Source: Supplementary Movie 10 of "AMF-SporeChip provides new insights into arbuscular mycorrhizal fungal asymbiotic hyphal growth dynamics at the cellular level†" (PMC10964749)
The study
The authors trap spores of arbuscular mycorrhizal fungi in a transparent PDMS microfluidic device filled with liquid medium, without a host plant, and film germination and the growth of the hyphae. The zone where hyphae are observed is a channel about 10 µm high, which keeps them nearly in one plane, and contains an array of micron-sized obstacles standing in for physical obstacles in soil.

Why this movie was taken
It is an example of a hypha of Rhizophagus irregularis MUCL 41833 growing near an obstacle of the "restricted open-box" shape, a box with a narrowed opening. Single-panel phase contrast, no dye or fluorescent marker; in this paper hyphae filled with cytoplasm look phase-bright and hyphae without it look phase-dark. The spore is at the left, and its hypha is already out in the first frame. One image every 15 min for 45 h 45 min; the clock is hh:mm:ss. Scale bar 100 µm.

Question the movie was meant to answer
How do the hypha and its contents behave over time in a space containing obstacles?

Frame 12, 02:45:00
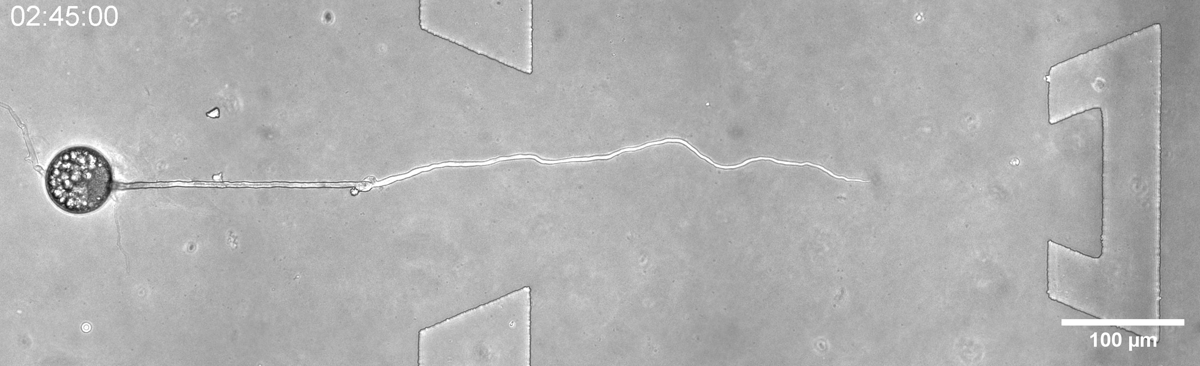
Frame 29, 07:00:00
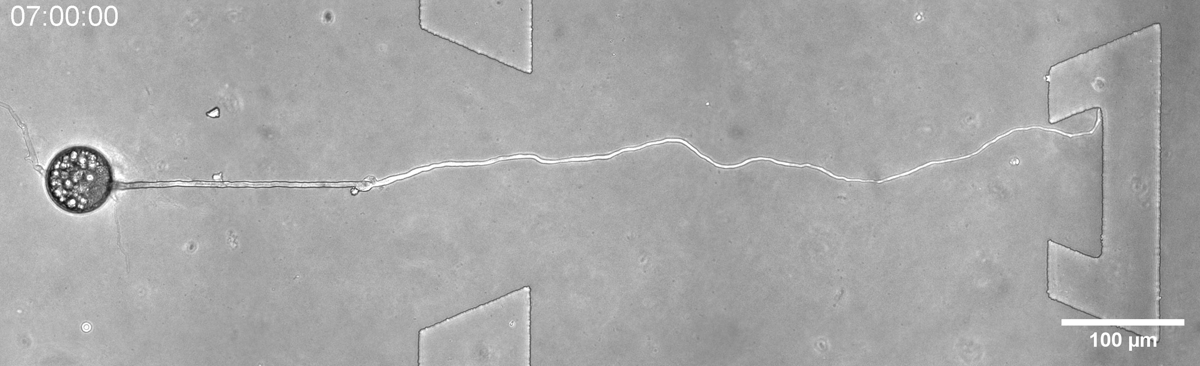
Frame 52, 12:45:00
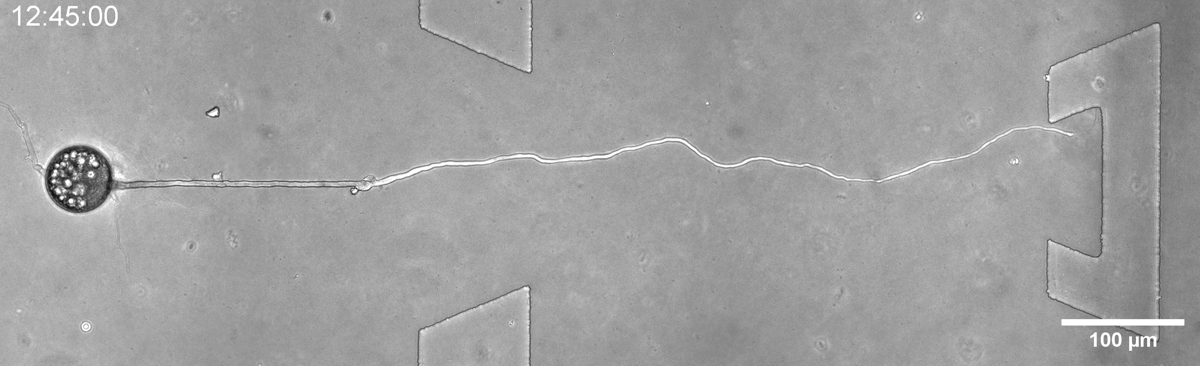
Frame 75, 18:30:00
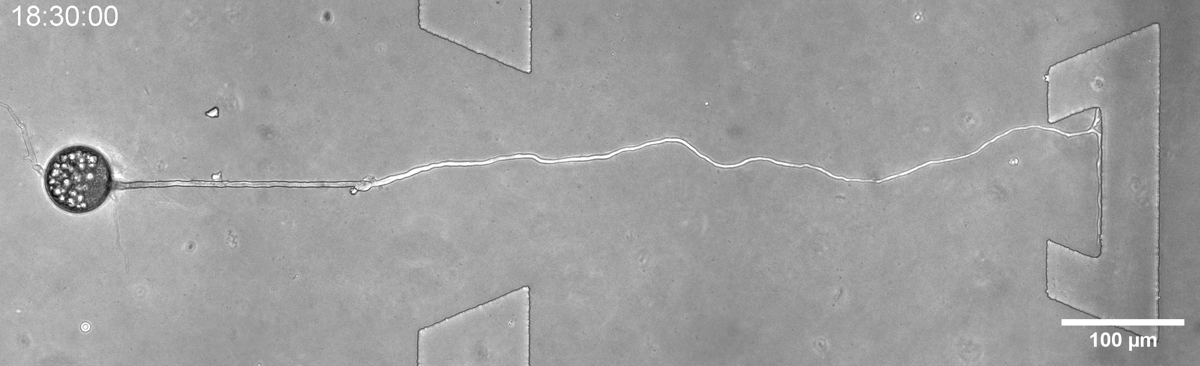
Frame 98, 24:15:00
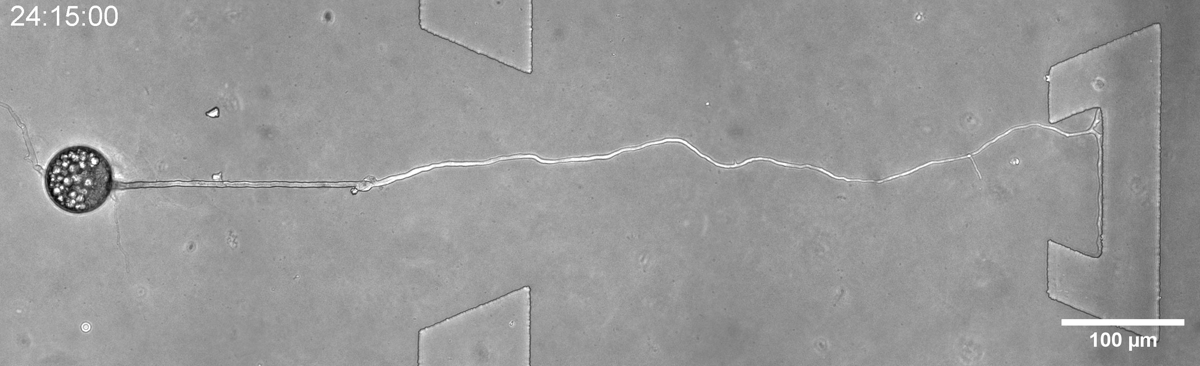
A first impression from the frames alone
A blocked, emptied tip segment refills along its old tube and then branches just behind the dead apex. Seen: bright contents leave the corner segment between about 09:45 and 10:45 and hold short of the back wall until 12:45. They creep back from 13:00 at roughly 15 µm/h and fill the corner by about 15:15. A side branch leaves the bend at about 15:45. The old apex never resumes growth. Known: AM fungi withdraw protoplasm and septate, and refilling of emptied hyphae has been reported (PMC12712441). Inference: withdrawal here is a reversible state, and the return of cytoplasm or turgor triggers a new apex at the bend. The short delay between refilling and branching is the part the background does not explain.

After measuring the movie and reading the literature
Emptied fungal tip refills, then branches beside it
A fungal thread stuck in a corner pulled its contents back, pushed them forward again along the same tube about three hours later, and then grew a side branch just behind the stuck tip; the source paper already describes this sequence for this movie.

The needed tests of cause (turgor, wall stain, many blocked tips scored with and without refilling) cannot be run on these movies. The one available check, counting what follows a refill, came out against a strict rule: a lateral branch followed in 3 of 4 refills, not all.

What is seen. A hypha of Rhizophagus irregularis grows into the inner corner of a box-shaped obstacle and stops. Between about 09:30 and 10:30 the bright contents leave about 32-34 µm of the tip. They wait until about 13:00, then advance at 15.7 µm/h and reach the old apex at about 15:15. A side branch appears at the bend at 15:30-15:45. Nearby debris and the basal hypha stay constant, so this is not focus. The refilled tube has the same centreline and cross-section as before (offset 0.00 µm, correlation 0.95). The first reader's observation is therefore confirmed, except that "dead apex" is too strong, since it refills completely.

What is not shown. The reader infers that the return of cytoplasm or turgor triggers the new apex. Movie 11 has three more refills. Two were followed by branches (frames 9-16; frames 91-96), and in the second of these the bud existed before the segment emptied. In the third, the contents withdrew over frames 83-89, came back to the old apex by frame 92, and that apex kept growing without a lateral branch. Branches also arise with no refilling, twice in this movie and at least three times in Movie 11. The delay varies from about 30 min to about 2 h. A common supply from the spore that feeds both refilling and renewed growth fits better, but is itself inference. Septa were not resolved here; that part comes from the paper.

The source paper already reports the event. Its text describes retraction, a septum about 40 µm back, breach, refilling and "a new branch emerging shortly behind the tip". Fig. 6 shows it, and Fig. 7 plots rates, pauses and kymographs for nine reversals, where R6 appears to be this one (my inference). Fig. 8 stains other hyphae. The paper calls the signal unknown. A review also notes repopulation of emptied hyphae; Lee 2011 could not be opened.

What is left is small: growth restarted near the refilled end after 4 of 4 refills in two movies of one strain, 3 times as a branch. These events were chosen by eye. The finding is real, published, and of low interest as a new result.

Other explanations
1. Common cause: renewed supply or turgor from the spore end drives refilling and also growth, which may be a branch or the old apex (about 60%). For: growth followed all 4 refills, as a branch in 3 and as resumed tip growth in 1; branches also occur without refilling. Against: turgor and flow were not measured, so this is inference.

2. Ordinary branching behind a blocked apex, with refilling only restoring contents at that site (about 20%). For: branches without refilling, and a bud site set before emptying. Against: nothing decisive.

3. A new or intrahyphal hypha in the old tube (about 5%, as an alternative to returning contents). For: slow, narrow front. Against: zero centreline offset and profile correlation 0.95. A wall stain would be needed and none exists for this movie.

4. Focus change or drift (under 1%): excluded by stable debris and basal brightness.

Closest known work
PMC10964749 (opened, source): nearest. Same movie, same event, same order, including the branch. Left over: the delay, and a count of what follows a refill.
PMC12712441 (opened, passages): review stating that AM fungi can repopulate abandoned hyphae by septum removal, citing Lee 2011; no obstacle and no link to branching in those passages.
PMC3385095 (Lee 2011): could not be opened. According to the source paper, it proposed septum removal as control over cytoplasm expansion in Rhizophagus.
PMC6613077 (not opened, search result only): Neurospora hyphae meeting obstacles; the abstract opening concerns the Spitzenkörper and growth direction.

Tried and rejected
My earlier count of 3 of 3 refills followed by branching was wrong: a closer look at Movie 11 found a fourth refill with no branch. Focus change, drift and repeated frames: rejected. New hypha on another path: rejected. A fixed refill-to-branch delay: rejected; about 1.5 h here, about 30 min (one frame) in one Movie 11 event and about 1.5-2 h in another. The first automatic front detector failed through its threshold; the redone version agrees with the kymograph, though it still misreads frames 37 and 40 by brief dips. An automatic onset measure for the later lateral branch missed a visible branch and was not used; it was timed by eye. The late Movie 11 fork near frame 172 was not counted as a branch, because its outer part was already visible at the right at frame 169 and so it may be an incoming hypha. Not possible here: wall or septum stain, turgor measurement, faster imaging, scoring across many blocked tips.

